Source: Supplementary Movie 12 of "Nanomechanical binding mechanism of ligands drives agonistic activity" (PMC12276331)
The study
The authors compare how antibodies against the human immune receptor CD40 (hCD40) and its natural ligand, the trimeric protein hCD40L, interact with hCD40, using force measurements on cells and high-speed atomic force microscopy (HS-AFM) of single molecules.

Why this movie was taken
It belongs to the HS-AFM recordings of hCD40L together with hCD40 assemblies of various sizes. No cells are present: purified extracellular hCD40 and His-tagged hCD40L were pre-mixed (10 nM each, 1:3 ratio), placed on a nickel-treated mica surface and scanned in HEPES buffer at pH 7.4. There is no fluorescent label; the colour shows surface height, from dark (low) to bright (high). Material stuck to the tip may make molecules look wider than they are. The dashed circle is an annotation by the authors, not signal. Single panel, 4 frames, clock from 0.000 to 1.170 s (about 0.39 s per frame if evenly spaced). Scale bar 10 nm.

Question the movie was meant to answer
How do hCD40L and hCD40 assemblies behave relative to each other over time?

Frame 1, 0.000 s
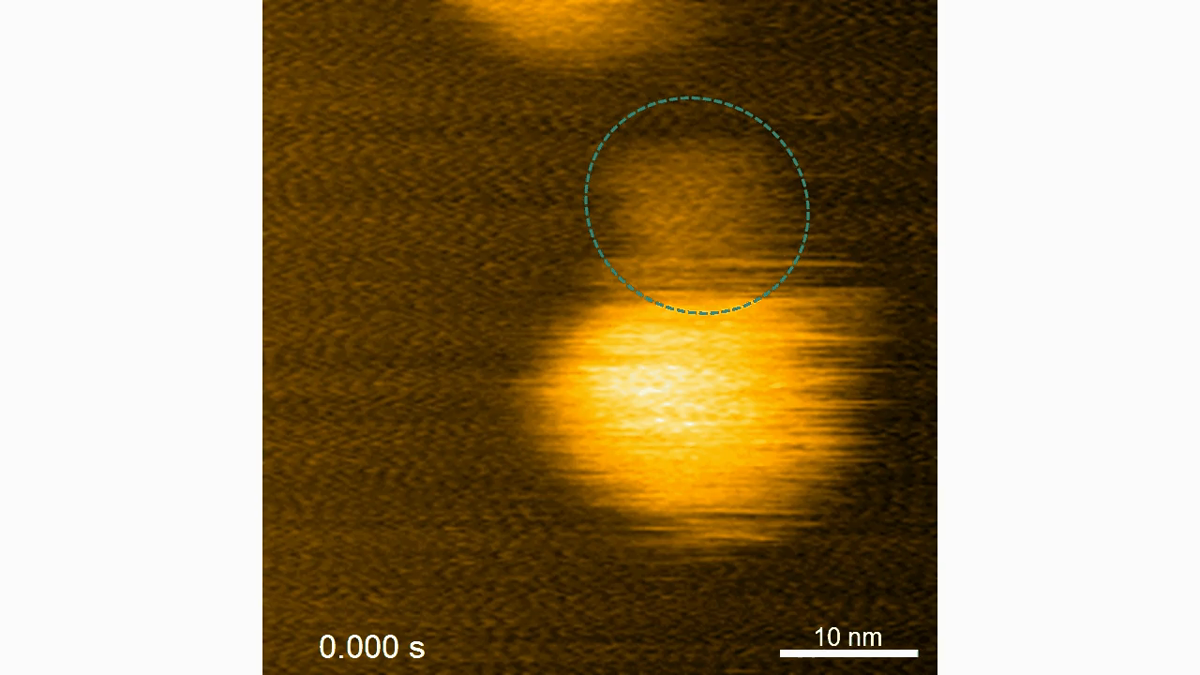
CD40 is a TNF-family receptor on B cells, dendritic cells and macrophages, and its ligand, CD40L, is displayed mainly by activated T cells. In cells, trimeric CD40L can engage up to three CD40 chains in the grooves between its subunits. Drawing receptors together in this way lets their cytoplasmic tails recruit TRAF adaptors and signal. Here only the extracellular receptor and purified ligand are present, so the experiment isolates binding and assembly: do ligand and receptor assemblies stay together, separate or exchange partners within about a second? The ligand's His tag probably helps hold it on the nickel-treated mica, while less firmly held protein may move.

At the start, a tall protein body, over 20 nm across along the scan lines and 16–18 nm the other way, lies against a much lower one, about 12 nm wide, inside the authors' circle; part of a third body enters at the field edge. In the study's sister recordings such circles enclose CD40 assemblies beside CD40L, so the low body is probably CD40 and the tall one CD40L. The tall body is wider than ligand recorded alone (about 14 nm), from tip broadening or from receptor already bound. The circle carries the style those recordings use for a bond, so the authors appear to score this contact as binding. The frame itself shows only contact: no gap separates the two, and tip broadening could close a small one. Streaks where they meet and along one flank of the tall body could reflect protein moving during the scan or imperfect tip tracking.

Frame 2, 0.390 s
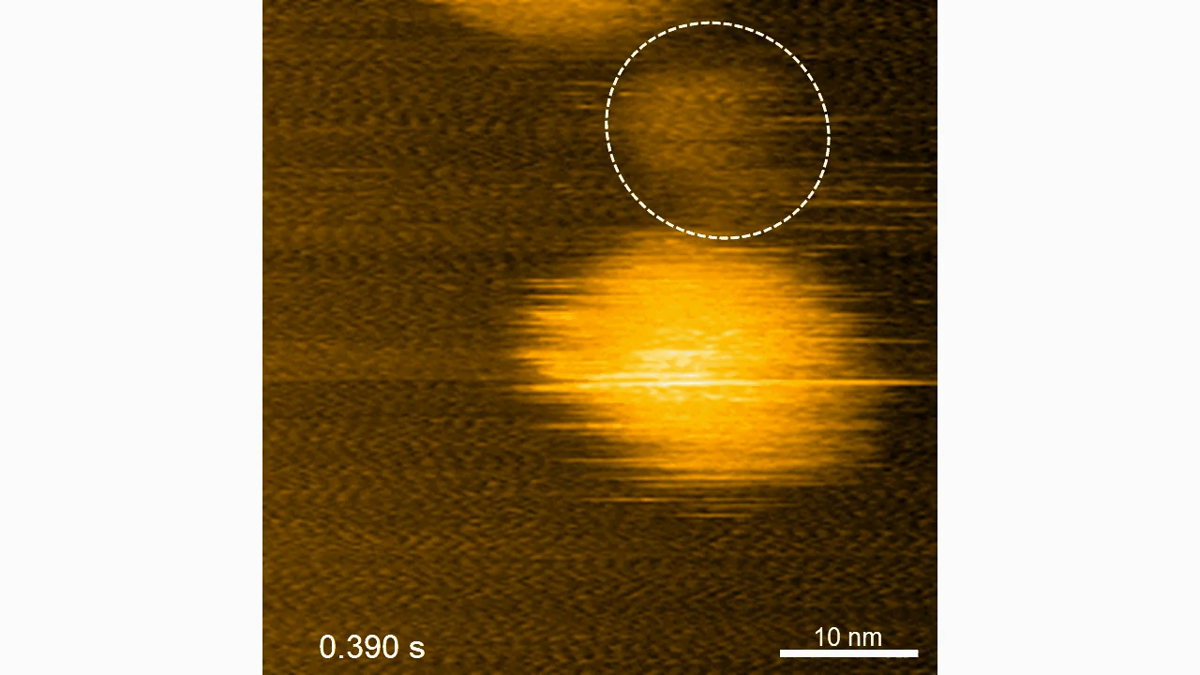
The low assembly, probably CD40, pulls away from the tall body, and the authors' circle switches to the style they use for an unbound state. The contact gave way within one frame interval, but it began before the recording, so its lifetime is unknown. The low assembly travels 5–6 nm, while the tall body shifts the same way by about 3 nm and the third body by about 2 nm. Part of the motion is therefore probably shared stage or sample drift, and the net retreat from the tall body is only about 3 nm. The opening is uneven: on one side it is close to bare mica, but on the other a haze still stands more than half as high, in displayed height, as the low assembly. The tall body's sloping edge may account for the nearest part; further out, a flexible link or protein blurred by motion remains possible.

If the tall body contains CD40L and the low one CD40, this could be an unbinding event. Two neighbours that never bound could also diffuse apart on mica, or the scanning tip could push the looser one. The low body stays mostly compact, so it moves as a unit rather than falling apart. The tall body's summit looks lower and its flanks more streaked, which could mean that it is rocking or reorienting, or that the tip is tracking it poorly; loss of a subunit is not shown.

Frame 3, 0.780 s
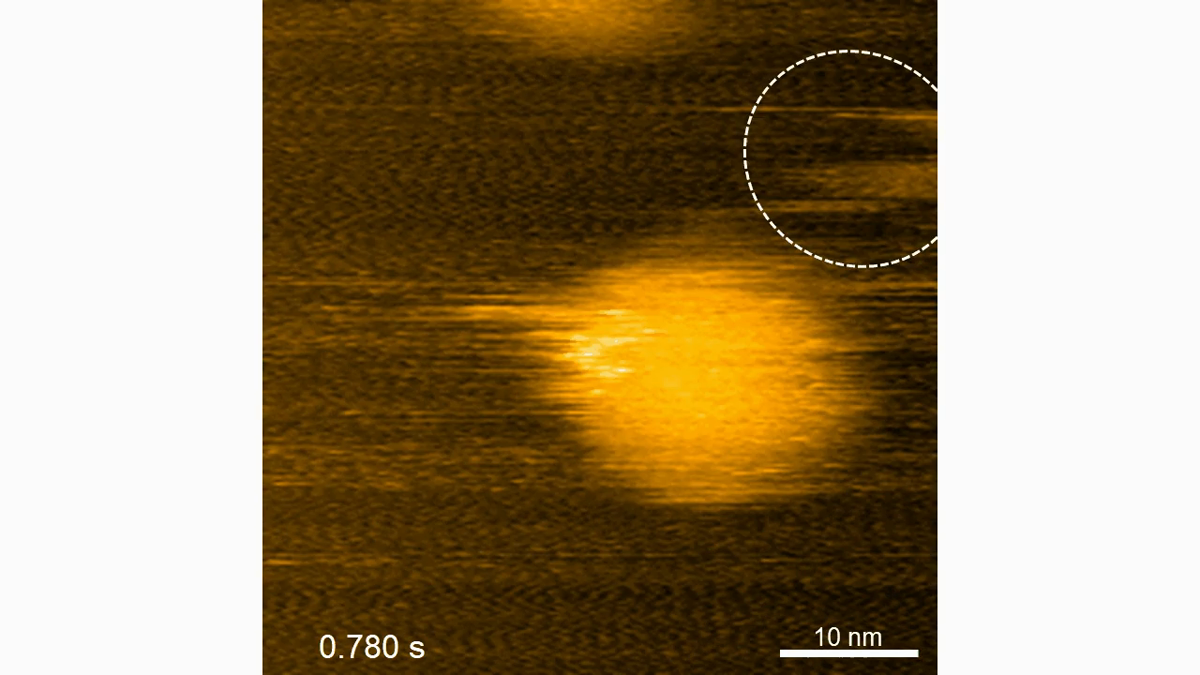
The low assembly has now left the tall body's side and is loosely held on the mica. It travels roughly 10 nm or more, mostly sideways, and partly leaves the field, while the tall body and the third body move only about 1–3 nm, so most of this motion is its own rather than drift. It now appears as broken streaks instead of a compact patch, probably because it moves while scan lines are being recorded; breakup, or a different molecule arriving, cannot be excluded. Its path lies along the streaks, the tip's fast-scan direction, so tip pushing remains plausible alongside free diffusion.

The wider gap makes a lasting bond between the two less likely, but does not prove that they had been bound. The tall body stays in place and keeps its overall size, consistent with firmer anchoring, perhaps through a His tag. Its highest point shifts from near the centre to one flank, which could reflect tilting, rearrangement of subunits or unstable tip tracking.

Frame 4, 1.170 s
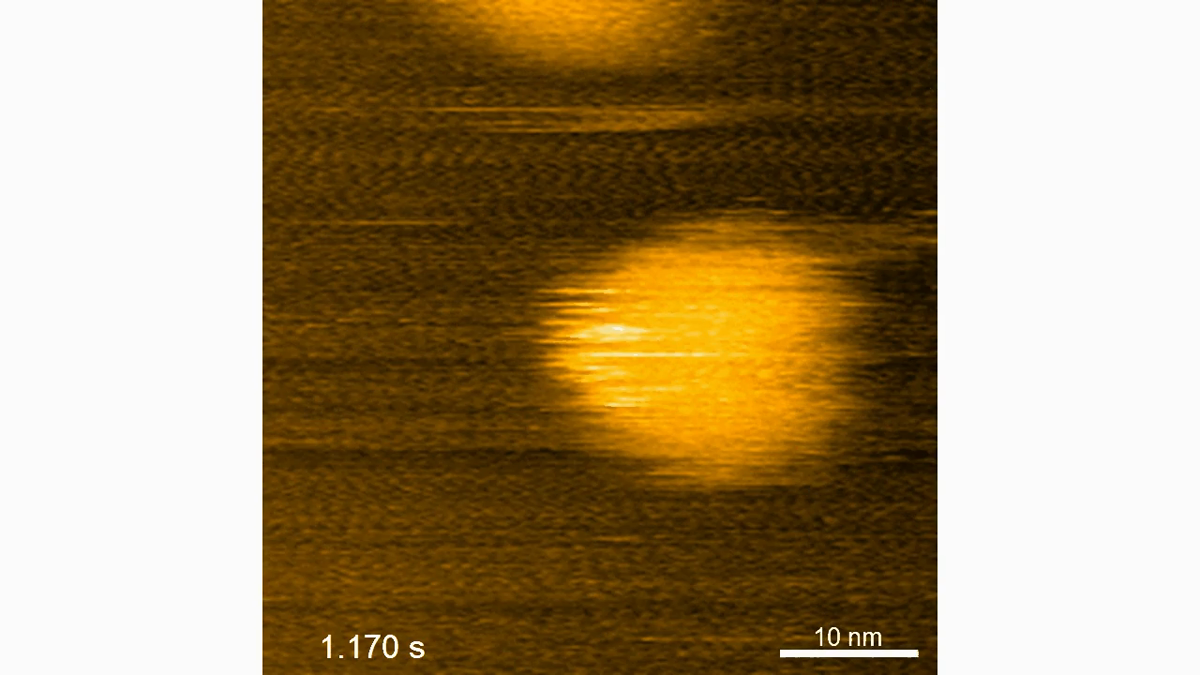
The low assembly is gone from where it was last seen, while the tall body stays in place, so by about 1.2 s the two have separated with no visible return. The low assembly has probably diffused or been pushed out of the field; desorption into the buffer would look the same. A short run of streaks between the tall and third bodies, spanning only a few scan lines, suggests protein moving too fast to be imaged whole. It could be the same assembly or another molecule, since the identity cannot be followed across this gap.

The tall body keeps its footprint, so losing its neighbour does not visibly dismantle it. Its highest region stays on the same flank, still streaked. In a sister recording a tall body shows the same streaked, raised flank before any partner is marked beside it, and its summit is central again one frame later. Unstable tip tracking or brief rocking therefore fits as well as a lasting tilt, and the shape cannot be tied to the lost neighbour. If these are ligand and receptor assemblies, the sequence fits the end of a bond, but one separation whose start was not recorded cannot give a bond lifetime or prove prior binding.

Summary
CD40L is a trimer that can hold up to three CD40 receptors together. In cells, receptor clustering brings tails close enough to recruit TRAF adaptors. Soluble trimers alone activate CD40 poorly, because the trimeric complexes must themselves cluster, and CD40 also self-assembles weakly without ligand (PMC9655775). Here only purified ligand and receptor ectodomains are present, so the movie isolates contact and separation on mica, without signalling.

At 0.000 s a low assembly lies against a tall body with no gap, and the authors' circle carries their bond style. By 0.390 s the circle is in their unbound style: the low assembly has backed off by about 3 nm beyond the tall body's own shift, though haze persists across part of the opening. At 0.780 s it lies partly outside the field, broken into streaks, probably because it moves during scanning. By 1.170 s it is no longer recognisable; brief streaks between the tall and third bodies could be the same assembly or another molecule.

The tall body keeps its place to within about 3 nm and its footprint throughout, while its highest region moves to one flank. By analogy with the sister recordings the tall body is probably CD40L, perhaps carrying receptor, and the low one a CD40 assembly; height alone does not prove this.

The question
The movie answers the question partly. A small, low assembly leaves a larger, steadier body within one 0.39 s interval and does not visibly rejoin it by 1.170 s. The frames at 0.000 and 0.390 s show the separation; those at 0.780 and 1.170 s show the low assembly leaving and the tall body remaining. If these are receptor and ligand, this fits dissociation, which is how the authors mark it. A sister recording shows the opposite order, a free assembly followed by marked contact for two frames, so both directions occur in this system.

Prior binding is not shown by the pixels, because tip broadening could hide a gap at 0.000 s. Tip pushing could also have caused the departure. Contact began before the recording, so one event in four frames gives no bond lifetime or strength, no firm identities, and no dependence on assembly size.

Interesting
The tall body's highest region moves from near its centre to one flank between 0.390 and 0.780 s and stays there at 1.170 s. Losing a neighbour is a tempting cause, but a sister recording shows the same raised, streaked flank before any partner is marked, so rocking or poor tip tracking is at least as likely. Comparing forward and backward scans, and imaging ligand alone with the same tip, would test this.

The two bodies differ strongly in mobility: the low one travels 10 nm or more in one interval while the tall one stays. The ligand's His tag may anchor it to nickel. The difference is clear; the cause is uncertain. Imaging tag-free ligand, adding imidazole, and varying tip force or scan direction would separate anchoring from pushing.

The opening at 0.390 s is not clean. One side is near bare mica, but the other keeps more than half the low assembly's displayed height. Part may be the tall body's sloping edge; the rest could be a flexible link holding the partners briefly, or protein blurred by motion. Confidence in a link is low. Faster scanning of the gap, with CD40 alone or a binding-deficient ligand as control, could show whether links precede separation.

